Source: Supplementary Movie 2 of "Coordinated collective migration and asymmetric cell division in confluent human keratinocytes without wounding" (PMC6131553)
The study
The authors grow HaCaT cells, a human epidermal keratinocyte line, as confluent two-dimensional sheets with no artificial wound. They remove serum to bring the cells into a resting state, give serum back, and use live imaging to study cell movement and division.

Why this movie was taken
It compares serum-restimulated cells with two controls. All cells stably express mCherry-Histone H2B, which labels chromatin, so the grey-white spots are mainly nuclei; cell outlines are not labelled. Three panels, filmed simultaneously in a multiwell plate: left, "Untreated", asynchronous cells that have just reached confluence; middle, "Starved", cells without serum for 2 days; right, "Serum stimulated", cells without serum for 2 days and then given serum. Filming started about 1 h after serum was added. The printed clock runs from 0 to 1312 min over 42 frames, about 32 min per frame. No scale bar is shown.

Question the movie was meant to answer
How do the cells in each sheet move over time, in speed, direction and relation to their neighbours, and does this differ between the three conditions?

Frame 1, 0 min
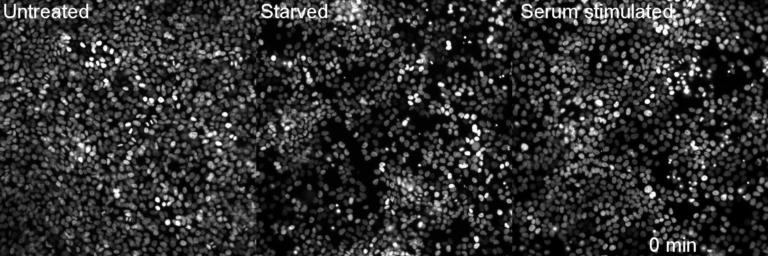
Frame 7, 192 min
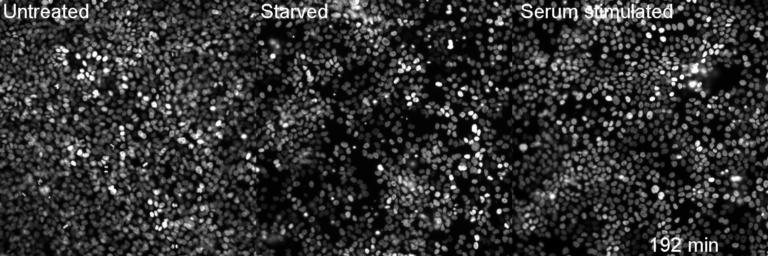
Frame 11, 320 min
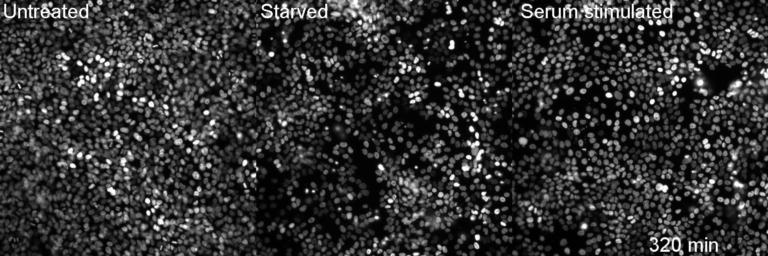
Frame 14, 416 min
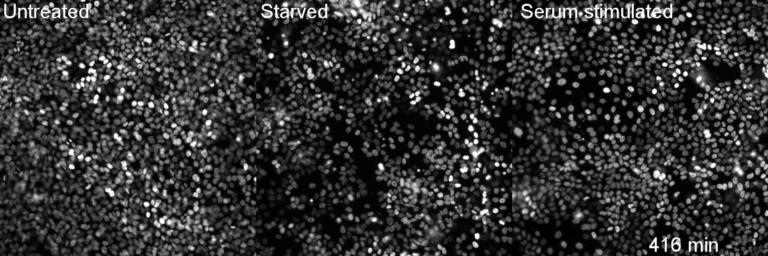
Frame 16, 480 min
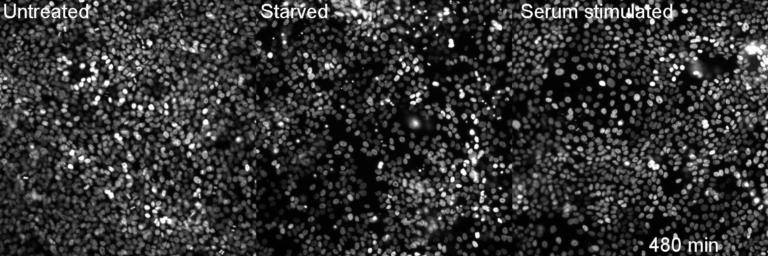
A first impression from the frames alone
Some 'gaps' may be single giant, very flat cells, because they contain one isolated nucleus and do not close. Seen: all three sheets contain dark areas with a lone nucleus surrounded by a dark ring at least one to two nuclear diameters wide. In the restimulated sheet, the gap travels for hours with little area change. Its nucleus shifts toward the middle and keeps pace with the border. Known: spread keratinocytes can be much larger than their neighbours, and only chromatin is labelled here. Inference: a large flattened cell, perhaps senescent, differentiated or polyploid, would explain both the central nucleus and the failure to fill. This would change the earlier reading that the stream's heading overrides crawling into free space. A real hole containing one isolated crawling cell remains possible.

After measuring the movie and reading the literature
One carried dark gap, not proven giant cells
In a moving sheet of skin cells, one dark patch with a single small nucleus drifts along with its neighbours for about 16 hours, but what covers the patch is not shown, and two other supposed giant-cell patches look like a dividing cell and passing debris.

The question is whether dark discs with one nucleus are giant flat cells. The test that would decide it, a cell outline over the gap, is not available in this movie. Of three examples offered, one survives.

In the untreated sheet the nucleus forms a plate-like figure at frames 19-20 and becomes two at 21-22. It looks like a dividing cell, and its dark surround holds dim nuclei. In the starved sheet no nucleus sits in the middle at frames 3-7; the spot at frames 9-10 is a small bright body that shifts and changes number, best read as debris. Neither supports a senescent giant.

In the restimulated sheet the gap is real. One nucleus stays in it for 31 of 31 frames, 12-42, about 16 h. It and its neighbouring ring have nearly equal mean steps, differing by about 2 px after 30 steps against a net path of 146 px. It is carried with the sheet, although a cell fixed to the rim of a true hole would be too. Two parts of the first description need correcting: the area varies from 550 to 276 px2 and falls at the end, and the nucleus is clearly off centre in frames 19-25.

Is it giant? Its nearest-territory area is at least twice the panel median in 23 of 31 frames and never above 2.8 times, inside the sparse tail. The dark area is larger, about 4-8 median territories, but includes neighbours' margins. Similarly bright nuclei in large territories have a median area of 37.7 px2, against 16.5 here. The measurement does detect large nuclei, so this one's small size speaks against strong flattening or polyploidy. It also counts against my own reading of a moderately spread cell. Isolated nuclei are frequent in the starved panel, occur in Movie 3, and become rare in the restimulated panel.

In Movie 4, nucleus-poor regions look smooth in transmitted light, with some faint flat cells, but compression hides edges. One void there closed within about 4 h. No opened movie (0 of 5) shows a second tracked carried gap.

My preferred reading is a thin patch shared between a moderately spread cell and stretched neighbours (45%). A single cell filling the gap (20%), a bare hole with an attached cell (20%), unlabelled cells (10%) and a senescent, differentiated or polyploid giant (5%) remain.

The paper uses this movie for speed and trajectories; the passages searched do not discuss gaps. HaCaT cell area is known to be larger at wound edges. The useful outcome is a caution: a nuclear-only movie cannot show that a persistent dark patch is a hole.

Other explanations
(1) One large flat cell fills the whole gap, not senescent or polyploid: about 20%. For: one nucleus in 31 of 31 frames, co-movement, dark area 4-8 median territories. Against: small nucleus, changing area and nucleus position. (2) Giant senescent, differentiated or polyploid cell: about 5%. For: no division seen in 16 h, which is weak because the paper reports divisions from 25-30 h. Against: nucleus below local median area. No marker or DNA-content data. (3) Bare hole with one attached cell: about 20%. For: shrinks about 40% late, featureless darkness, small nucleus. Against: nucleus keeps with its ring, though a cell attached to the rim would too; patch lasts about 15 h, whereas one Movie 4 void closed in about 4 h by its printed clock, in a different medium and n=1. (4) Cells with little or no mCherry-H2B in the gap: about 10%. For: expression is very uneven, and dim nuclei fill the untreated dark spot. Against: none seen in the stimulated gap, but truly unlabelled cells would be invisible.

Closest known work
PMC6764804 (opened by keyword) is the nearest: HaCaT cells at a wound edge have larger actin-outlined areas than bulk cells. Same: HaCaT area varies with open space. Different: a wound, no carried patch. PMC6131553 (source, opened): same sheets moving together; gaps not treated in passages read. PMC9371707 (opened by keyword): serum-triggered displacement of quiescent keratinocyte sheets; my keywords returned nothing on gaps or large cells. PMC13469578 (not opened, abstract only): modelling of spontaneous persistent holes in monolayers, relevant to the bare-hole rival. What is left as new: a single example of a nucleus-poor patch carried about 365 um with one nucleus in it.

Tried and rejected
Grey level as a test of coverage: values of 4-8 sit near the compression floor and cannot separate thin cytoplasm from bare plastic. Ring membership: only 10 of 25 links survived frames 24-36 and some tracks merged, so it is not claimed. Movie 4 transmitted light: too compressed to draw cell edges; its description says 16 min per frame but its printed clock advances 32 min, and the clock was used. Movies 7 and 12 show membranes but no gap. Isolated-nucleus counts use a fixed grey threshold, so conditions are not compared statistically; the untreated zero partly reflects its brighter background, and the stimulated fall to 1 may partly reflect a rising background. The lone nucleus brightens and its measured area drops in frames 37-42, unexplained.

